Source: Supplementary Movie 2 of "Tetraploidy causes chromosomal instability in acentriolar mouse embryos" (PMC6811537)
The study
The authors make tetraploid mouse embryos by blocking cytokinesis, then film the following divisions to see how a doubled genome affects spindles and chromosome segregation. Mouse embryos at these stages have no centrioles; acentriolar microtubule-organising centres (MTOCs) are used in spindle assembly instead.

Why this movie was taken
It follows mitosis in a live 4-cell binucleated embryo (CD1 mouse), the first division after cytokinesis was blocked with Latrunculin B at the 4-to-8-cell transition, so that each blastomere has two nuclei. Grey is microtubules (SiR Tubulin), cyan is chromatin (H2B:RFP) and magenta is CDK5RAP2:GFP, marking MTOCs (called spindle poles in the movie description). It is a single-panel three-dimensional reconstruction from confocal imaging. The printed clock is in minutes, with 0 at nuclear envelope breakdown, and runs to 72 min; stage labels are printed. The paper gives 3-min intervals for these recordings. Scale not stated.

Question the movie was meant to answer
How do the microtubules, MTOCs and chromosomes behave when a cell with two nuclei goes through mitosis?

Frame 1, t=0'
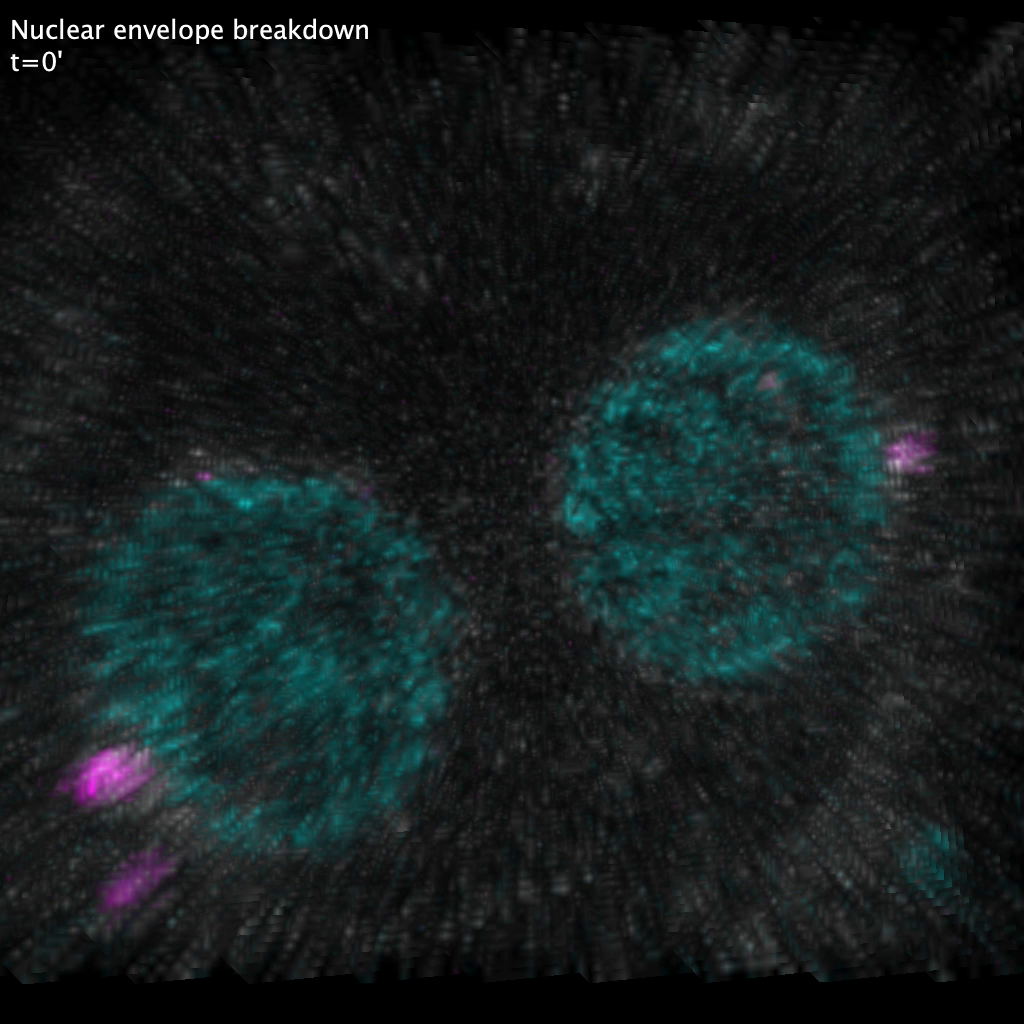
This blastomere holds two nuclei in one cytoplasm because Latrunculin B, which blocks actin assembly, stopped its mother from cleaving after the chromosomes had separated. Each nucleus should carry a replicated diploid set, so the cell enters mitosis tetraploid. Mouse embryos at this stage lack centrioles. In their normal divisions, acentriolar MTOCs and microtubules nucleated around chromosomes are known to self-organise into an array, which motors and crosslinkers sort into two poles. The test here is whether two separate chromosome sets and their MTOCs end up in one bipolar spindle, in two spindles, or in a multipolar one.

At envelope breakdown the chromosomes have only begun condensing: H2B still fills two rounded, granular territories with a clear gap of cytoplasm between them. CDK5RAP2 forms one main cluster beside the outer edge of each nucleus, several times stronger at one than at the other, with smaller foci at or over the nuclear surfaces. A further cluster lies farther out in the cytoplasm, touching neither nucleus. The main MTOCs therefore start facing away from the shared cytoplasm, perhaps because each nucleus inherited material from a former spindle pole. Tubulin is weak and dispersed but already enriched at the two main clusters, with no spindle yet; its radial streaking probably comes from the reconstruction, so I would not read it as asters.

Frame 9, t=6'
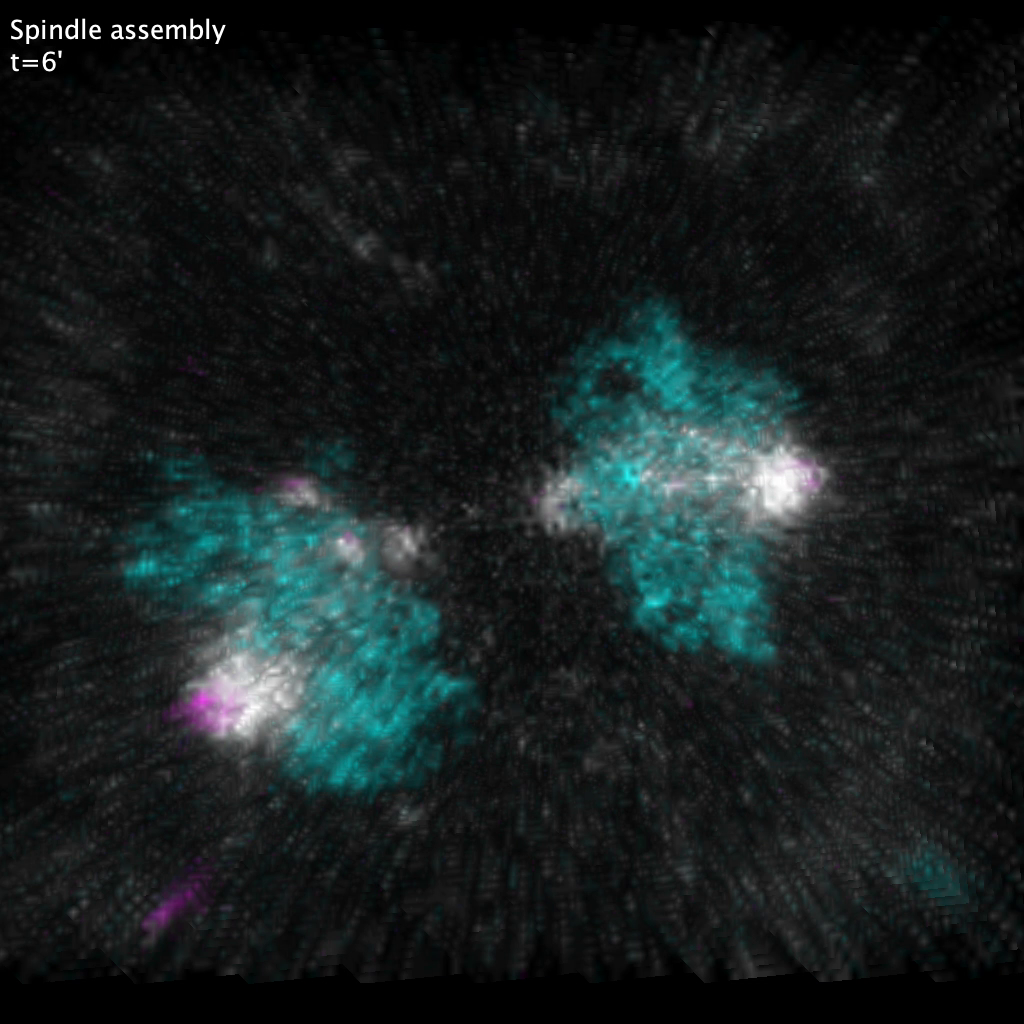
Microtubule assembly has started independently around each chromosome set, so the cell is building two arrays rather than one shared one. Within 3 min tubulin gathers at the large CDK5RAP2 cluster outside each set. By 6 min it forms dense masses, mainly on the chromosome-facing side of the MTOCs. That bias suggests chromosomes help locally, probably through RanGTP, while CDK5RAP2 is known to promote γ-tubulin-dependent nucleation. The cytoplasmic CDK5RAP2 cluster away from chromosomes gathers no obvious tubulin, which fits this.

Smaller tubulin foci, some with CDK5RAP2, have grown on the inner sides. One set now has microtubules running through it between a strong outer pole and a weak inner one, a lopsided early bipolar array. The other has one dominant outer pole facing several unmerged foci.

Both chromosome masses have lost their nuclear outline and compacted, the latter indented beside its main MTOC. As they compact, the outer MTOCs come about a quarter closer together and the two sets about a sixth closer, though they remain apart. Microtubules capturing chromosomes could do this; in early mouse embryos nuclear F-actin is also reported to draw chromosomes inward at envelope breakdown (PMC12719554), and nothing here separates the two.

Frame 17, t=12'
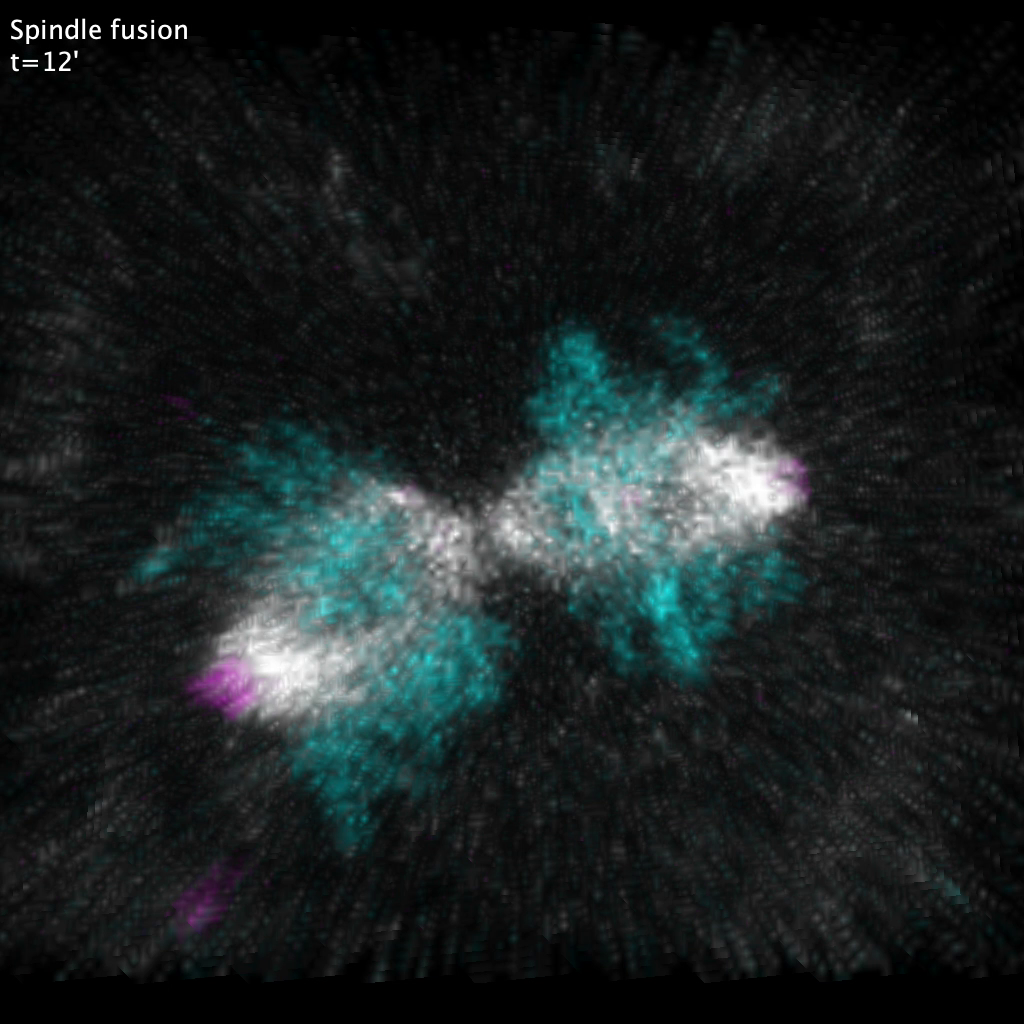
The two half-built spindles have met at their inner ends, so the cell is starting to turn two arrays into one. Up to 9 min each mainly matures on its own: the more advanced array fills in as a continuous spindle through its chromosomes, while the other set's inner foci enlarge. Between 9 and 12 min those foci coalesce into a broad inner end, and the gap between the arrays closes to a narrow, dim waist, which looks like first contact rather than complete fusion.

The outer poles move together by only about 6%, but the two chromosome sets come about a fifth closer. Contact therefore seems to come both from inward microtubule growth and from each chromosome set shifting toward the other within its array, with crosslinkers and motors such as kinesin-5 or dynein perhaps joining the ends. CDK5RAP2 stays concentrated at the two outer poles and is sparse at the inner ends, which may make those weakly focused ends easier to merge.

The chromosomes now flank each microtubule bundle as wings, consistent with a prometaphase belt, but remain two separate sets. The outlying CDK5RAP2 cluster still lacks obvious tubulin.

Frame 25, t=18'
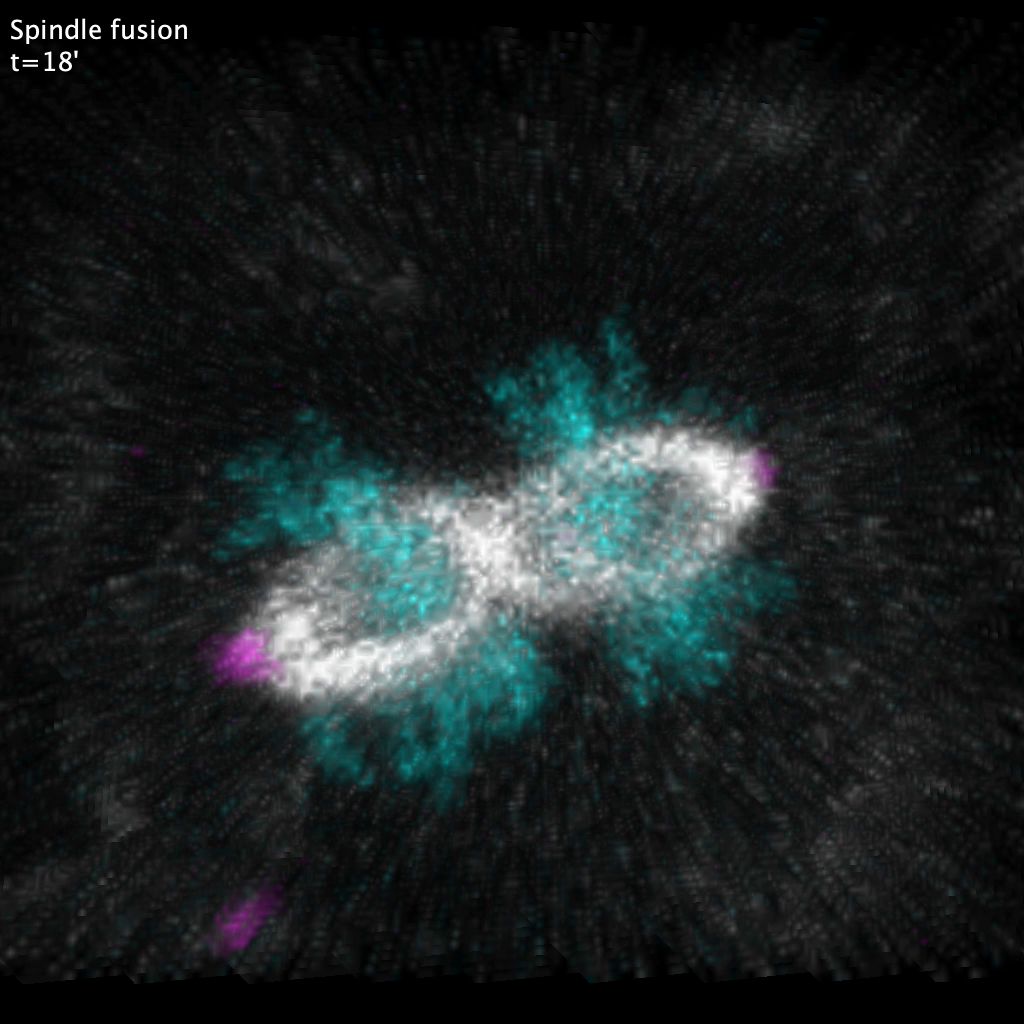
The two arrays are now joining into one continuous microtubule structure, so the cell is converting two spindles into a single elongated one with two dominant ends. By 15 min the dim waist has become a dense tubulin bridge. By 18 min the bridge is broader, and thick bundles run from the outer poles along the flanks of each array into it.

The junction gains tubulin but no matching CDK5RAP2, which stays at the two outer ends. It therefore does not look like a new MTOC-rich pole; more likely crosslinkers and motors are bundling microtubules from both inner ends, though this resolution cannot show their polarity. The outer poles also draw modestly closer, by roughly a tenth of their separation, consistent with the linked arrays pulling together or shortening.

The chromosomes remain in two sets around and across their own arrays, with parts of each shifted toward the junction. Microtubule fusion is thus running ahead of chromosome gathering, and no common metaphase plate exists yet.

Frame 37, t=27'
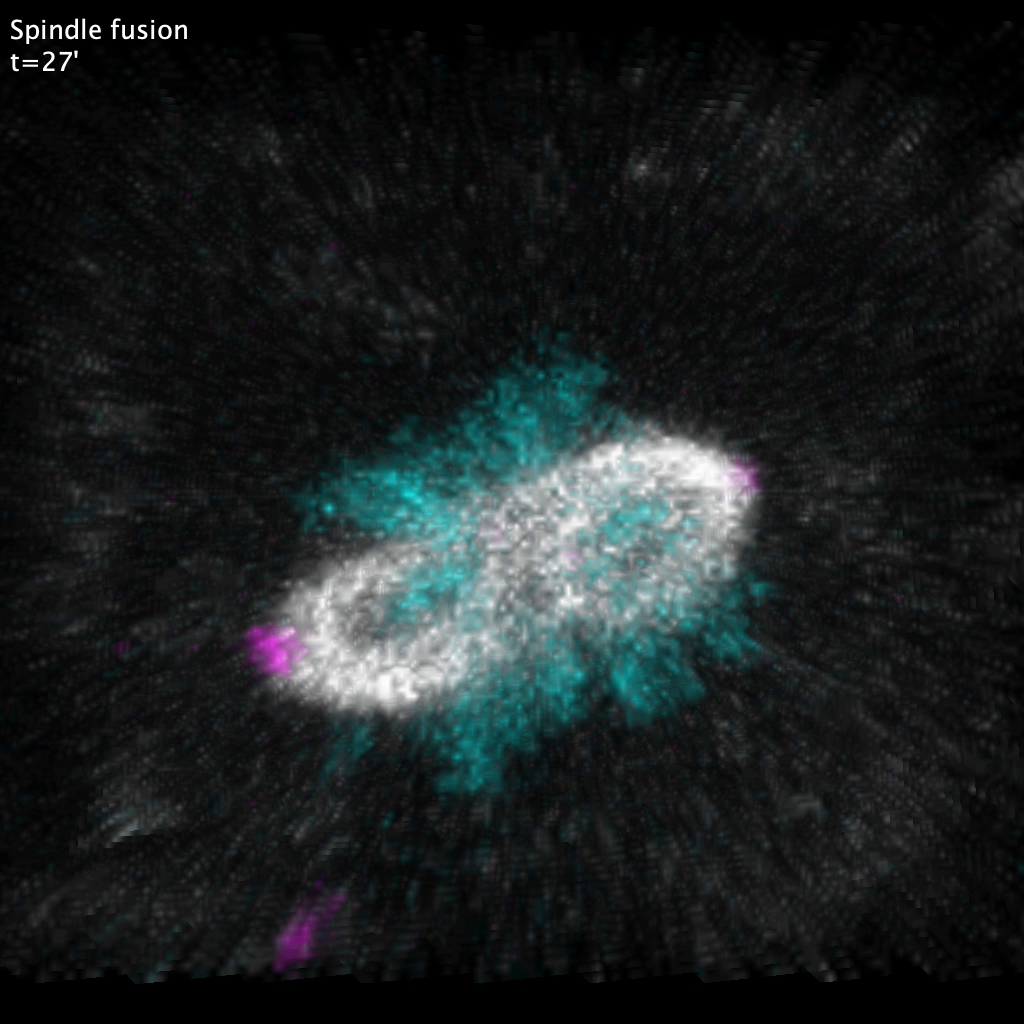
The two arrays have become one bipolar spindle, and the chromosome sets are now following the microtubules into it. At 21 min the junction is still a dense, pinched crossing. By 24 min tubulin has filled the waist, and by 27 min the junction is nearly as wide as the arrays and no longer denser than its surroundings. The inner ends have therefore lost their identity as foci. Probably their microtubules turn over or are sorted by motors and crosslinkers into bundles aimed at the two outer poles, the only places with strong CDK5RAP2. Very faint CDK5RAP2 specks inside the junction may be leftover minor MTOCs, but they organise no visible pole.

The outer poles draw together by about another tenth, shortening the spindle. The chromosome wings along one flank have merged into a continuous band and those along the other nearly so, while chromatin over the spindle still shows two patches. Chromosomes are thus gathering toward a shared middle, but the belt is broad and not yet a metaphase plate.

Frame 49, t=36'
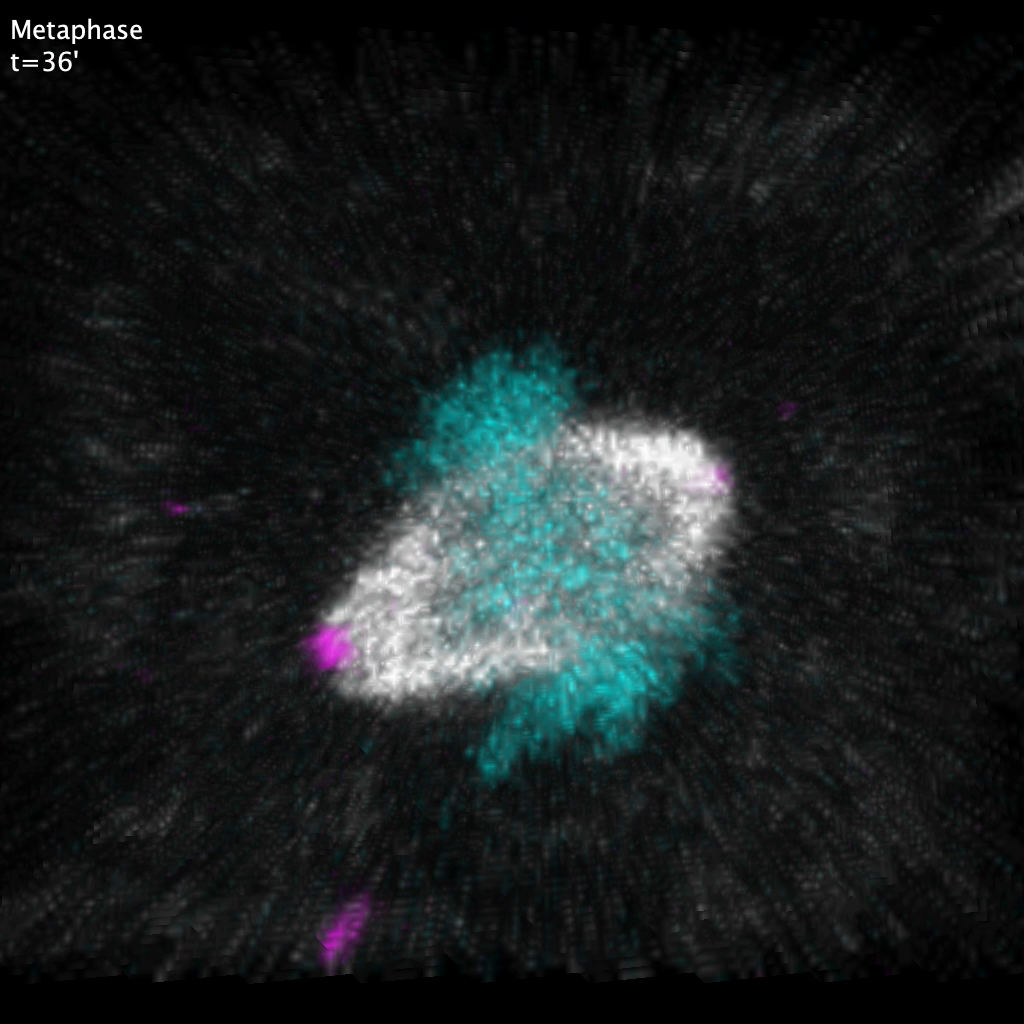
The chromosomes from both nuclei are now congressing onto one shared equator, so the cell has turned two mitotic figures into a single tetraploid metaphase. At 30 min chromatin still lies in separate patches over the spindle. By 33 min, when the metaphase label appears, these form one field, and by 36 min the belt is much narrower along the spindle axis and roughly perpendicular to it. Kinetochore pulling and chromokinesin pushing probably drive this, although individual attachments are not resolved. The plate is still thick and ragged, with lobes straggling poleward along one flank.

The poles draw together steadily by about 15%, while the spindle middle fills and widens into a stout barrel. Microtubule turnover and motor sorting probably rebuild the elongated, joined arrays into this shape. The two poles are unequal: CDK5RAP2 is much stronger at one, and at both it caps only part of a broad tubulin end. Microtubules therefore appear not to be focused onto the MTOCs alone, as expected without centrioles.

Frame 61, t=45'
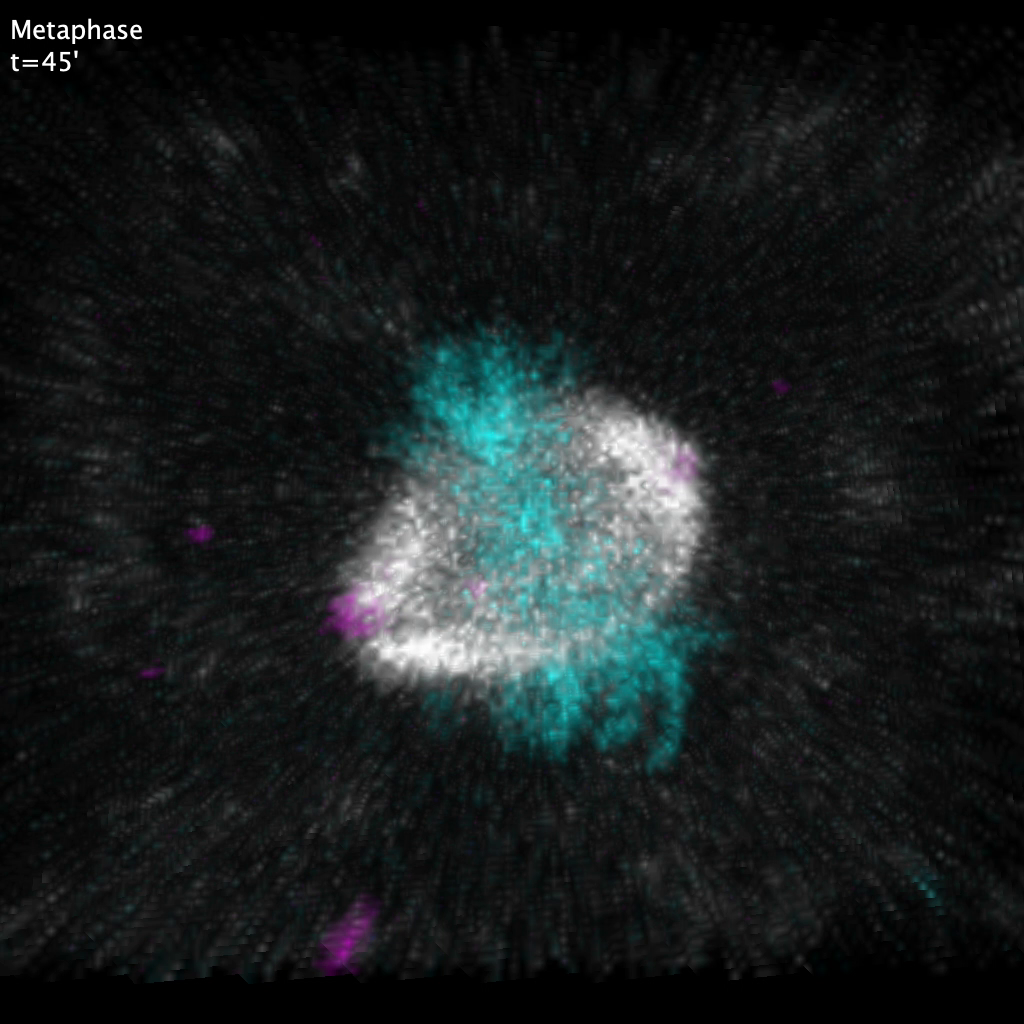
The cell is refining its single tetraploid metaphase: the spindle shortens and rounds up while chromosomes keep aligning, with no sister separation yet. The two main MTOCs draw together by about another 15%, leaving a squat barrel with broad, blunt ends; fused dual spindles in bovine zygotes are likewise round with broad poles (PMC8563290). Tubulin extends around each end well beyond the CDK5RAP2 patch, supporting pole organisation that does not depend on the MTOCs alone. Depolymerisation near the poles, or motors sliding microtubules inward, could shorten it.

By 42 min chromatin over the spindle forms a continuous band between the flanking masses, and at 45 min its central part is narrower. The edges remain ragged: one trailing lobe is drawn in, but another strand projects from the same flank, and a small chromatin patch lies off the plate on the stronger-MTOC side. Unattached kinetochores there could be delaying anaphase through the checkpoint, though attachments are not visible.

A small CDK5RAP2 focus inside the spindle moves from near the spindle middle at 36 min to about a third of the spindle length from the stronger pole, without forming a third pole; dynein or poleward flux could carry it. The stronger pole's signal weakens by 45 min, but the outlying cluster also dims, so MTOC loss need not be the cause.

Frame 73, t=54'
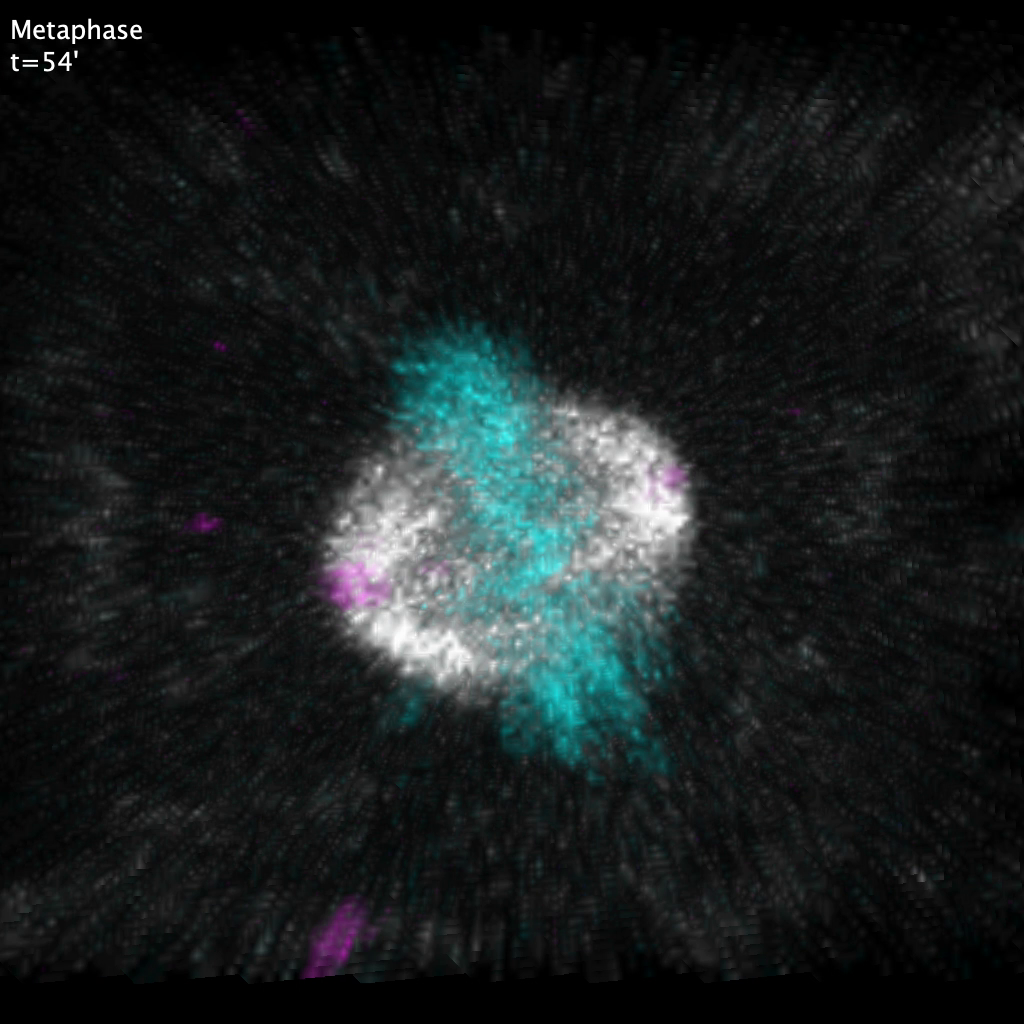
The tetraploid cell is consolidating its shared metaphase plate, still without sister separation. Between 45 and 54 min the chromatin over the spindle sharpens into a continuous band joining both flanking masses, roughly perpendicular to the spindle axis. The straggling lobe on one flank is largely drawn in, although a thin strand projects there at 51 min, and a small patch detached at the other edge at 51 min is no longer separate by 54 min. Dynamic kinetochore attachments probably drive this alignment.

The patch beside the stronger-MTOC half of the spindle stays off the plate. It holds only about 1% of the H2B signal, roughly what one of 80 replicated chromosomes would give. If it is an unaligned chromosome, it could keep the checkpoint active or later missegregate: the checkpoint restrains anaphase in cleavage-stage mouse embryos (PMC3123354), but is reported to be inefficient in zygotes and 2-cell embryos (PMC10965688).

The main MTOCs move only about 8% closer, so shortening is slowing as the spindle settles into a compact, broad-ended barrel. The faint inner CDK5RAP2 focus continues toward the stronger pole, by dynein or poleward flux, although projection could contribute. The stronger pole's signal rises at 48 min and dips again at 51–54 min, so these changes look like fluctuation rather than a clear gain or loss of MTOC material.

